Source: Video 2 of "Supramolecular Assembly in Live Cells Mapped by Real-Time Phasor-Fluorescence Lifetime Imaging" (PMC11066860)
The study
The authors designed a small fluorescent peptide, 1·TAT, carrying a TAT tag meant to bring it into cells by endocytosis and a chemical switch that responds to hydrogen peroxide inside cells. The switched product is designed to self-assemble. They follow the peptide in living cells and test how it affects them.

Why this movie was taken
It is the basic live view of the peptide with cells, by ordinary intensity-based confocal microscopy. The cells are MDA-MB-231 human metastatic breast cancer cells treated with 1·TAT (25 and 50 µM were used in these experiments; which one is shown here is not stated). Single panel: grey is transmitted light, green is fluorescence, understood to be the peptide's own NDI dye. Green intensity shows where the dye is but does not by itself tell free from assembled peptide. The printed clock (h:min:s) runs from 0 to about 4 h 7 min, roughly 2 min per distinct frame. The white bar is a scale bar; its length is not given.

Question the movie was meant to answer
Where does the green signal appear over time, in what form, and does the appearance of the cells change?

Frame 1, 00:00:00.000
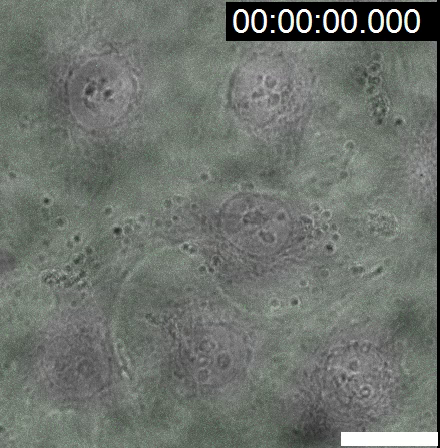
These are MDA-MB-231 breast cancer cells, flat and adherent, at the start of their exposure to 1·TAT. In other work, cationic TAT peptides bind negatively charged proteoglycans on the cell surface and are carried inward in endosomes, which mature toward lysosomes near the nucleus; some cargo may escape into the cytosol. Hydrogen peroxide, made largely by mitochondria and NADPH oxidases and often raised in cancer cells, should then trip the peptide's switch and allow assembly. The experiment asks where the NDI dye goes and whether the cells suffer, although dye intensity cannot by itself show that switching or assembly has happened.

At time zero the cells look healthy and well spread. At least six have smooth round or oval nuclei with several distinct nucleoli, and the cell below centre extends a broad, thin lamella with a clean curved edge. Clusters of refractile granules beside the nuclei, probably lipid droplets or vesicles, are part of the cells' existing contents and carry no distinct dye signal. The NDI signal is only a faint haze, weaker over the thick nuclear regions than over thin margins and gaps. That fits peptide still mostly in the medium and excluded from cell bodies, with no fluorescent puncta to indicate uptake yet.

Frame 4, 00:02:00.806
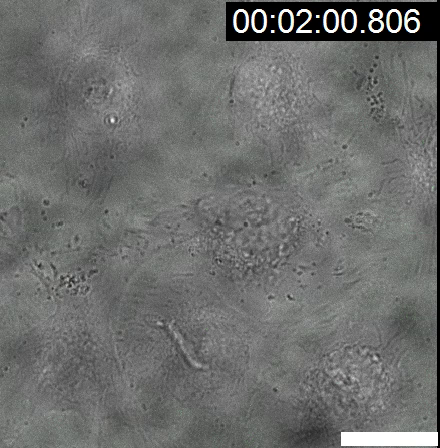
The cells stay attached and in place over these two minutes, with no clear sign of peptide uptake or injury. The focal plane has shifted, so the apparent loss of crisp nuclei and nucleoli cannot be read as nuclear damage. The view now catches granular material over and around the nuclei, especially in the central and lower-right cells. It also shows fine streaks in the thin cell margins, which may be actin bundles or shallow membrane folds.

The cell below centre now shows a short, curved ridge, and its smooth lamellar edge is no longer distinct. The ridge could be a membrane ruffle, since actin can fold a lamella within minutes, but it could also be an existing fold brought into view.

The NDI haze is fainter everywhere, and no puncta have formed. A general loss like this does not show peptide entering cells; the new plane, mixing or bleaching could each explain it. The nuclear regions still read below the surrounding haze, so the plasma membranes are probably still keeping most of the peptide outside.

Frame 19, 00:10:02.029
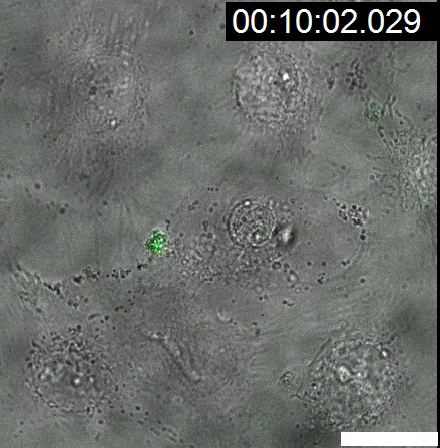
Peptide is starting to cross the plasma membranes, one cell at a time. The nuclear regions began darker than the NDI haze of the medium. The central cell loses that exclusion by about 4 minutes and the lower-left cell by 10, each rising to about the level of the medium, while the lower-right and far-right cells begin a diffuse filling at about 6 minutes and exceed the haze by 10. The cell below centre and both upper cells still keep dye out. Entry this diffuse suggests leaky membranes or direct TAT crossing more than slow release from endosomes.

The first concentrated peptide also appears, between 4 and 6 minutes, as a compact cluster of NDI-bright puncta at the edge of the central cell, where a beaded cell border meets it. It brightens and widens through 10 minutes. This fits TAT peptide gathering at membrane or in peripheral endosomes, though peptide stuck to debris is possible, and brightness cannot show whether it has assembled.

The central cell is probably under stress. Its nuclear profile becomes rounder, coarser and about a third narrower than at the start, while a refractile body forms beside it. Focus drift may contribute, but the timing with dye entry makes chromatin condensation after membrane injury plausible.

The ridge in the cell below centre stays put as it fades, making a fold likelier than an active ruffle.

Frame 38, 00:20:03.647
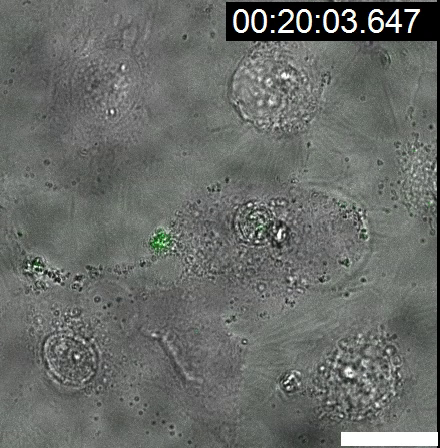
Two cells fill with peptide and then lose it. Diffuse NDI signal in the far-right and lower-right cells climbs well above the medium, peaks at about 16 minutes and has mostly gone by 20, while the first bright cluster stays steady, so focus or bleaching is an unlikely cause. Peptide probably entered through a failing membrane, bound soluble cytosolic components for a few minutes, then left with them as the leak widened. The upper-right cell stops excluding dye between about 16 and 20 minutes. Only the cell below centre and the upper-left cell still look clearly darker than the medium.

Injury accompanies this entry. The lower-right cell turns coarsely granular as it fills and empties, and a small projection beside it rounds into a refractile body, perhaps a bleb or a retracted process. The upper-right cell gains a sharper, rounder outline, consistent with its thin margin drawing in. The lower-left nucleus becomes sharply rimmed, coarse and smaller, so nuclear shrinkage is not confined to the central cell, although focus drift may contribute.

Peptide also collects at cell edges. The first cluster persists, while dye appears on granules lining the central cell's far margin by about 14 minutes, then along the border leading to its left-hand neighbour. By 16 minutes specks also overlie the central nucleus, at unknown depth.

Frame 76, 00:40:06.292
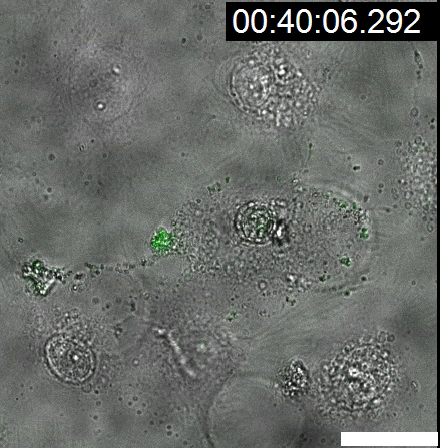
The injured cells are now losing control of membrane and volume. A smooth, clear dome rises between the lower-left cell and the cell below centre by about 22 minutes. A second emerges between the cell below centre and the lower-right cell by 24 to 26 and widens from about one and a half to over two central-nucleus widths by 40. A third, faint outline lifts from the upper-right cell from about 36 minutes. They look like large blebs: membrane freed from its actin cortex and inflated by fluid. In other cells with leaky membranes, small solutes equalise while trapped large ones draw in water, causing swelling, blisters and finally rupture [PMC3720895]. Most cells here had already stopped excluding dye, so the same process is likely. The domes carry no distinct dye.

The refractile body beside the lower-right cell grows into a granular cluster, so it may be vesicles, debris or a collapsing process more than a simple bleb.

The cell below centre keeps peptide out until about 36 minutes, then begins to admit it: by 40 minutes it is more granular and a faint dye-positive spot lies in its nuclear region. The upper-left cell still excludes dye. Elsewhere gains are modest, with more border granules carrying NDI dye and specks over the rounded central nucleus.

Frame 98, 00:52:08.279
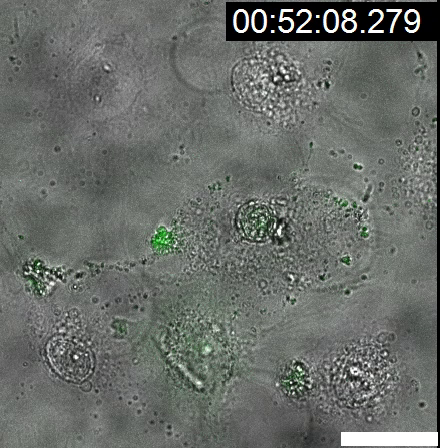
The cell below centre is now flooding with peptide, as the far-right and lower-right cells did earlier. Its NDI level matches the medium at about 42 minutes, then climbs well past it across the body and thin surroundings and is still rising at 52. Dye above the medium level means it binds something inside. The compact spot within its nuclear region also brightens; it is probably a nucleolus, where arginine-rich TAT peptides are known to bind RNA.

The same cell turns coarsely granular while it fills, which suggests a leaking plasma membrane, though endosomal escape or direct TAT crossing could also admit dye. The dome between it and the lower-right cell keeps widening as its outline grows fainter, consistent with thinning or with moving out of focus.

The upper-right cell is also losing volume control: the clear dome at its side enlarges steadily and is conspicuous by 44 minutes, without distinct dye. Peptide gathers on a new cluster between the lower-left cell and the cell below centre from about 44 minutes, and on the granular cluster beside the lower-right cell from about 50. Both may be debris or membrane exposed by the injured neighbours. The upper-left cell still excludes dye.

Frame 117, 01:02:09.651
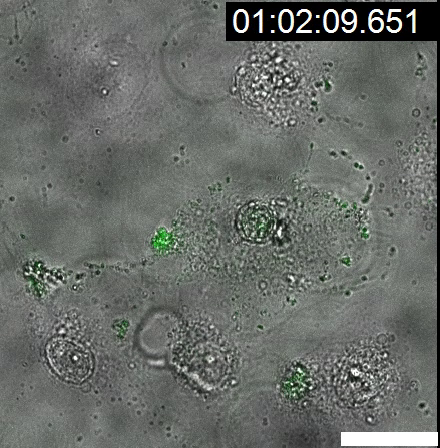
The cell below centre is collapsing, and it does not keep the peptide that filled it. Its diffuse NDI glow peaks at about 54 minutes, fades through 58 and is back near the level of the medium by 62, while its body tightens into a compact, coarsely granular mound. This repeats the rise and fall seen earlier in the far-right and lower-right cells. Dye clusters elsewhere stay bright throughout, so a focus change or bleaching is unlikely; dye probably escaped with soluble cytosol through a damaged membrane, although local quenching is possible. A new clear dome appears at its edge by 60 minutes and swells quickly by 62, so some membrane can still hold pressure, and damage may be local or partly resealed.

The bright nuclear spot remains in transmitted light but loses its distinct dye, so my case for peptide bound at a nucleolus is weaker.

The upper-right cell's dome widens and becomes fainter as its body coarsens, consistent with continued swelling. Dye meanwhile persists or increases on border granules, including beads near that cell, and on the cluster beside the lower-right cell, and faint specks spread over the central cell. Peptide there is retained better than the diffuse pool, probably by membrane or debris binding or in vesicles.

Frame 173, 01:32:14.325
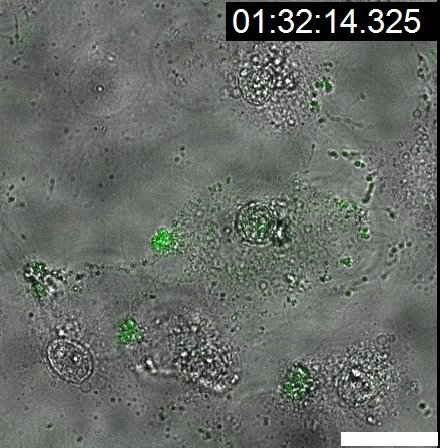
The cell below centre swells until its dome fails. The new dome widens fast until about 76 minutes while its rim grows fainter, then its outline dissolves by 86 to 92, leaving granular remains and a kinked refractile strand at its base. This fits fluid-driven expansion of membrane detached from cortex, ending in rupture or collapse, though thinning or moving out of focus could also hide it. The body beneath stays a coarse mound and does not clearly refill with NDI dye, so losing the dome did not leave peptide retained inside.

The upper-right cell follows a similar course: its dome fades, granules appear where it stood, and a small, round, coarse nuclear profile emerges, consistent with late necrotic injury.

Peptide builds most on the cluster between the lower-left cell and the dome, chiefly after 70 minutes, probably by binding exposed membrane or debris. The central cell gains slightly more dye over its nucleus and body. The lower-left nucleus keeps a smooth rim and nucleoli although its cell stopped excluding dye early, so a tidy nuclear outline here does not mean an intact membrane.

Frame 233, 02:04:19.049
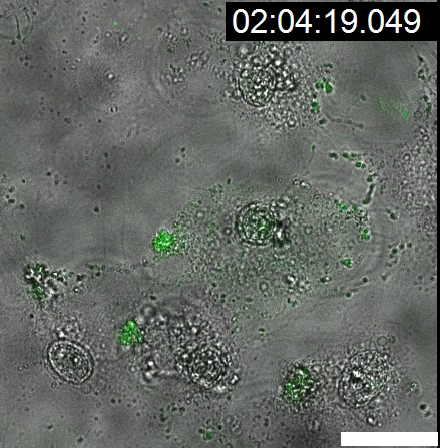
The leaky cells have largely passed from active collapse into a quiet, post-injury state. Only the cell below centre still reorganises visibly: its coarse mound loosens and spreads toward the peptide cluster on its left, and small vesicle-like bodies emerge there by about 108 minutes and stay. From about 112 minutes a rounded, coarse nuclear profile stands out within the mound, as in the upper-right cell earlier. This fits a dead or dying cell whose cortex has given way, letting membrane re-form into vesicles as the body flattens around a condensed nucleus, though slight refocusing could help reveal it.

The central cell's granules and the dye-bearing border beads hold nearly the same positions throughout. Live vesicles usually travel along microtubules within minutes, so transport has probably stopped, or these granules are stuck to membrane or substrate.

Peptide now binds where little was seen before. NDI signal about doubles over the upper-right nucleus and the mound below centre and rises over the lower-left nucleus, while the first edge cluster barely gains. Slow loading of nuclear material or overlying membrane in leaky cells would do this. The upper-left cell still excludes dye. From about 96 minutes a loose, diffuse dye patch also comes and goes between the upper-right and far-right cells, probably a peptide aggregate or membrane shred moving above the cells.

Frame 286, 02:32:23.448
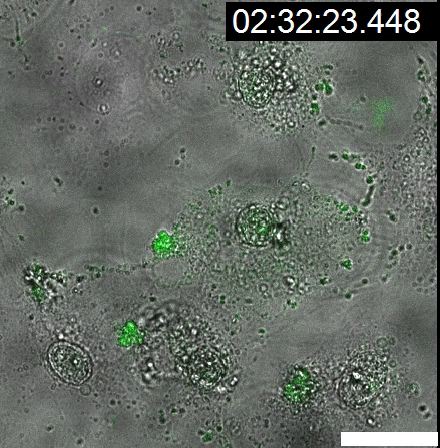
The injured cells stay in place and mostly keep their shape, but they are still binding peptide. NDI signal rises over every rounded nuclear outline: it roughly doubles over the lower-left nucleus and the mound below centre, and increases clearly over the central and upper-right nuclei and on the granular cluster beside the lower-right cell. Dye concentrated within these outlines fits cationic TAT reaching chromatin or RNA through leaky membranes, although peptide on the overlying surface remains possible.

The cell below centre still remodels locally: by about 138 minutes the rounded vesicles beside its peptide cluster give way to folded, refractile bodies, probably through collapse or fusion of loose membrane. Its coarse nuclear region barely changes. The small clear vesicle against the lower-left nucleus, present since the first hour, stays the same, so it is not a sign of new swelling.

Near the upper-right cell, the diffuse dye patch brightens, changes shape and shifts without a matching cell structure. It is probably a loosely held peptide aggregate above the focal plane, not uptake.

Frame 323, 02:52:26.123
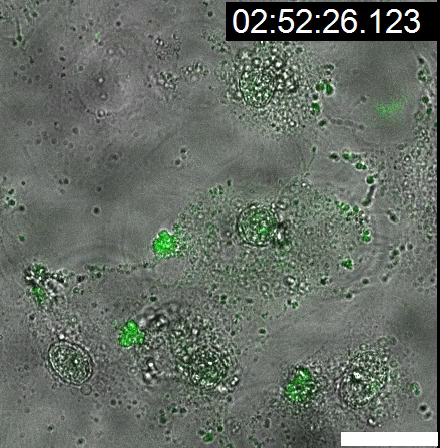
The leaky cells are essentially static now. Their nuclear outlines, border beads and bright peptide clusters all hold their places for twenty minutes, with no new domes, retraction or spreading. This strengthens the view that cortex-driven movement and vesicle transport have stopped in them, leaving membrane and nuclear remnants still attached to the substrate. The upper-left cell differs: it still keeps NDI dye out, and refractile vesicles and granules around its centre slowly change position.

What continues is slow peptide binding. NDI signal becomes stronger within the central cell's rounded nuclear outline, in the upper-right nucleus and in the coarse one below centre. The lower-left nucleus gains too, by about a third, while keeping its smooth oval rim. Diffusion through leaky membranes onto nucleic acid could do this without any living uptake, though dye on the overlying surface is not excluded.

Near the upper-right cell, the diffuse dye patch repeatedly reorients and changes shape without leaving the area. This fits a flexible, tethered peptide aggregate or membrane shred swaying in the medium.

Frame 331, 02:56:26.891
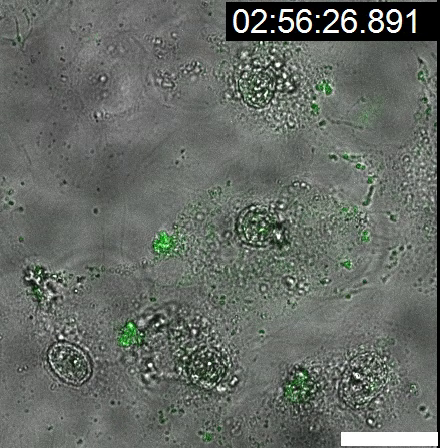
The injured cells themselves do not visibly change. Through about 174 minutes everything holds, then NDI signal drops at once, by roughly a third to nearly half, over the central and other nuclei, border beads, peptide clusters and even the haze of the medium, while cell texture changes everywhere. Simultaneous loss from unconnected structures fits a focus shift, not peptide release.

The central nucleus keeps its rounded outline but loses much of its dye, as do many specks over its cell body. The brightest clusters lose only slightly less in proportion and look strongly labelled because they started brighter. The drop therefore does not reveal whether nuclear dye fills the nucleus or lies on overlying membrane. It does warn that single-frame changes of this size are not evidence of binding or loss.

Thin strands beside the upper-right cell and in the far upper-left corner are still anchored, probably retraction fibres left on the substrate. The loose dye patch near the upper-right cell keeps swaying, now closer to it and fainter.

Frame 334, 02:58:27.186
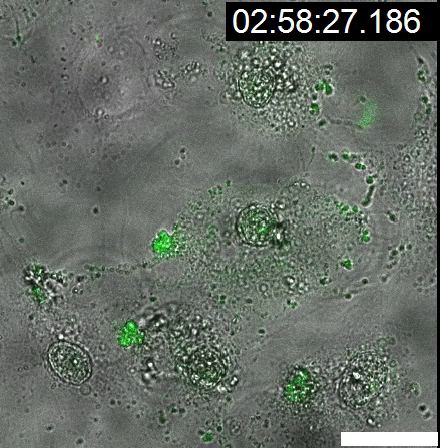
The injured cells hold still, and the peptide bound to them has not left. NDI signal returns within two minutes over the central nucleus, its cell body, the border beads and the granular cluster beside the lower-right cell, while granule and nuclear edges sharpen again. Recovery this fast, at the same sites and in unconnected structures, fits the focal plane coming back rather than new binding, and supports reading the earlier drop as a focus shift.

The dye over the central nucleus reappears as uneven specks within the same rounded outline, so this peptide is probably anchored to membrane or nuclear material instead of diffusing freely. Its depth remains unresolved. The small clear vesicle against the lower-left nucleus is also visible again, so it persists without obvious swelling.

The loose dye patch near the upper-right cell is brighter and more compact, consistent with a flexible peptide aggregate swaying through the plane.

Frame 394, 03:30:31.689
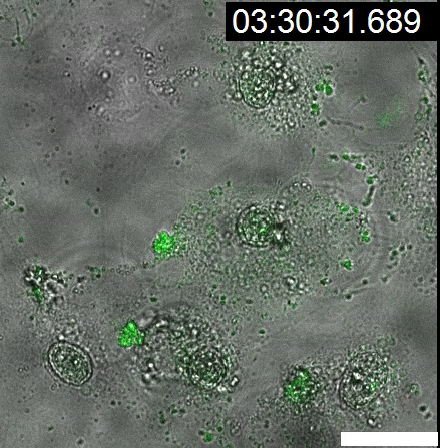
Most of the cells remain fixed remnants, but the upper-left cell is different: it still keeps peptide out, its body staying below the NDI haze of the medium, and its interior is still rearranging. A broad rounded outline is visible around its centre from about 182 minutes, refractile vesicles drift near it, and granule clusters at its edge string out and shift. Slow movement behind a membrane that excludes dye suggests a stressed cell that has held out, though a local change in height could imitate part of this.

In the cell below centre, the folded bodies beside the peptide cluster loosen near the end and a rounded outline appears there, consistent with loose membrane reopening or refocusing.

Bound peptide changes little: NDI signal stays on the same clusters, border beads and nuclear outlines, with no new cytosolic filling. The clusters are flat, while the lower-right and far-right cells gain slightly, so binding is slow but probably not finished.

The loose dye patch keeps changing shape and ends fainter and farther from the upper-right cell, as expected of a tethered aggregate swaying in and out of the plane.

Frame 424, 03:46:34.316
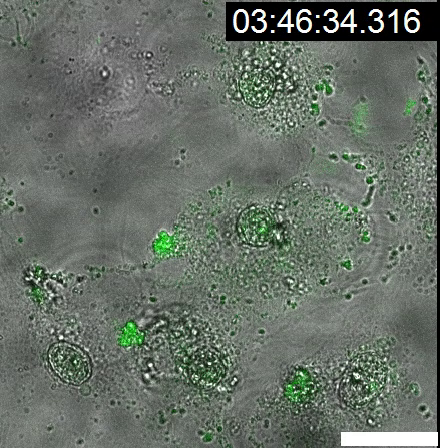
The cell remnants hold still, while the loose peptide outside them becomes more varied. Beside the beaded border of the far-right cell, a second NDI-bright patch shows faintly by about 220 minutes, sharpens by 222 and holds its place to 226. Its crisp outline puts it near the focal plane, so an aggregate from the medium may have settled on or snagged that border, though dye-coated membrane swinging into focus would look the same. The older patch keeps changing shape and ends nearer the upper-right cell, and a third, very faint haze lies between that cell and the central one. My picture of a single tethered aggregate was therefore too simple.

The upper-left cell still excludes dye. Its vesicles and edge granules stay in much the same arrangement but vary in sharpness, which fits slow movement or small focus changes and gives no sign that its membrane has failed.

NDI signal on nuclear outlines, border beads and the main clusters rises and falls together with the medium haze from frame to frame, so any binding in these sixteen minutes is too small to separate from focus. No further cytosol fills.

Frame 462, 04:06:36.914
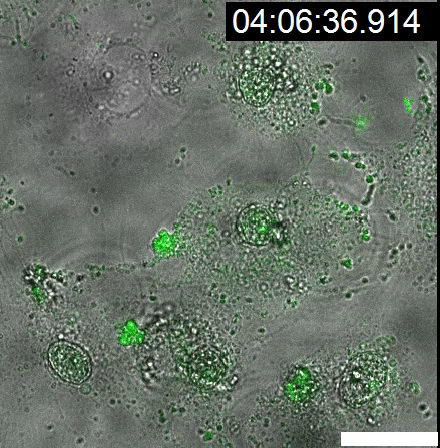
The remnants stay fixed, and the upper-left cell reaches the end still keeping peptide out. Its body remains below the NDI haze while its broad, clear, rounded outline sharpens again by about 232 minutes and persists, with granules strung along one side. This could be a late dome lifting from the membrane, or a nucleus or existing bulge settling into focus. Since dye is still excluded, it is the one cell here likely to have an intact membrane, although it looks stressed.

The loose peptide patch near the upper-right cell stretches, tilts and fades, yet twice gathers at the tip of a thin beaded strand from that cell. It is probably tethered there, perhaps to a retraction fibre. The second patch stays by its border, flexing slightly.

NDI signal on nuclear outlines, border beads and clusters swings up and down together with the medium, so gain within this interval is uncertain, but the lower-left, upper-right and lower-right nuclear regions mostly sit above their levels at 3 hours. By the end, peptide is mostly punctate and clustered on injured cells; earlier diffuse filling above the medium came and went in three of them. Severe injury accompanies exposure, but without untreated cells or an assembly readout, this movie cannot show that assembly caused it.

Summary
1·TAT is designed to enter by endocytosis, be switched by intracellular hydrogen peroxide and then assemble. At 0 min the MDA-MB-231 cells are well spread and keep the dye out. They then lose that exclusion one by one: the central cell by 4 min, the lower-left by 10, the lower-right and far-right from about 6, the upper-right by 20 and the cell below centre from 36–40. The far-right and lower-right cells fill diffusely above the medium, peak at 16 min and empty by about 20–22; the cell below centre does the same at 42–62, peaking at 54. Meanwhile NDI-bright puncta gather at cell edges from 4–6 min, nuclei shrink and coarsen, and large clear domes rise from 22 min and disappear by 92. After about 2 h the leaky cells are nearly motionless remnants that slowly bind more peptide, especially over nuclei. The upper-left cell excludes dye to the end. Focus shifts, including 2:54–2:58, limit fine comparisons.

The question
Largely answered for where and in what form. Peptide appears as edge clusters (4–10 min), as diffuse filling that comes and goes in three cells (6–20 and 42–62 min), as border beads and specks (20–40 min), and as speckling within nuclear outlines that grows from 2:04 to 4:06. Loose patches appear outside cells from about 1:36. Cell appearance clearly changes: compare 0:00 with 0:40 and 2:04 for small, coarse nuclei, granular bodies and domes. The movie does not show whether puncta are endosomes, surface deposits or debris, whether nuclear dye lies inside, or whether peptide is assembled. In the authors' companion lifetime recording of this same field, the first cluster starts with the medium's lifetime and shifts to another between about 10 and 28 min, consistent with assembly there. Without untreated cells, the injury cannot be assigned to peptide rather than imaging or handling.

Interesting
Cells fill diffusely, then empty. Membrane leak may let peptide bind soluble cytosol, which then washes out; large domes fit osmotic swelling of leaky cells, as after electrical membrane damage [PMC3720895]. The central nucleus narrows by about 40%, mostly by 20 min, with no fragmentation, suggesting necrotic rather than classical apoptotic death. Confidence: moderate. Test with propidium iodide, annexin V, an impermeant osmolyte such as sucrose, caspase inhibition and vehicle-treated, equally illuminated cells.

Peptide concentrates at cell edges and in loose extracellular patches. It may assemble outside cells, perhaps where peroxide escapes or where anionic membrane and debris collect it. Confidence: moderate for accumulation, low for cause. Test with a non-switchable peptide, extracellular catalase and heparinase.

Loss of exclusion is staggered, from 4 min to never, in neighbouring cells sharing one medium and light dose. A second field from the same study also keeps a few dye-dark cells at 4 h. Cells may differ in peroxide, surface charge, uptake or membrane repair. Confidence: high for the difference, low for the cause. Test with a peroxide sensor and many tracked cells.

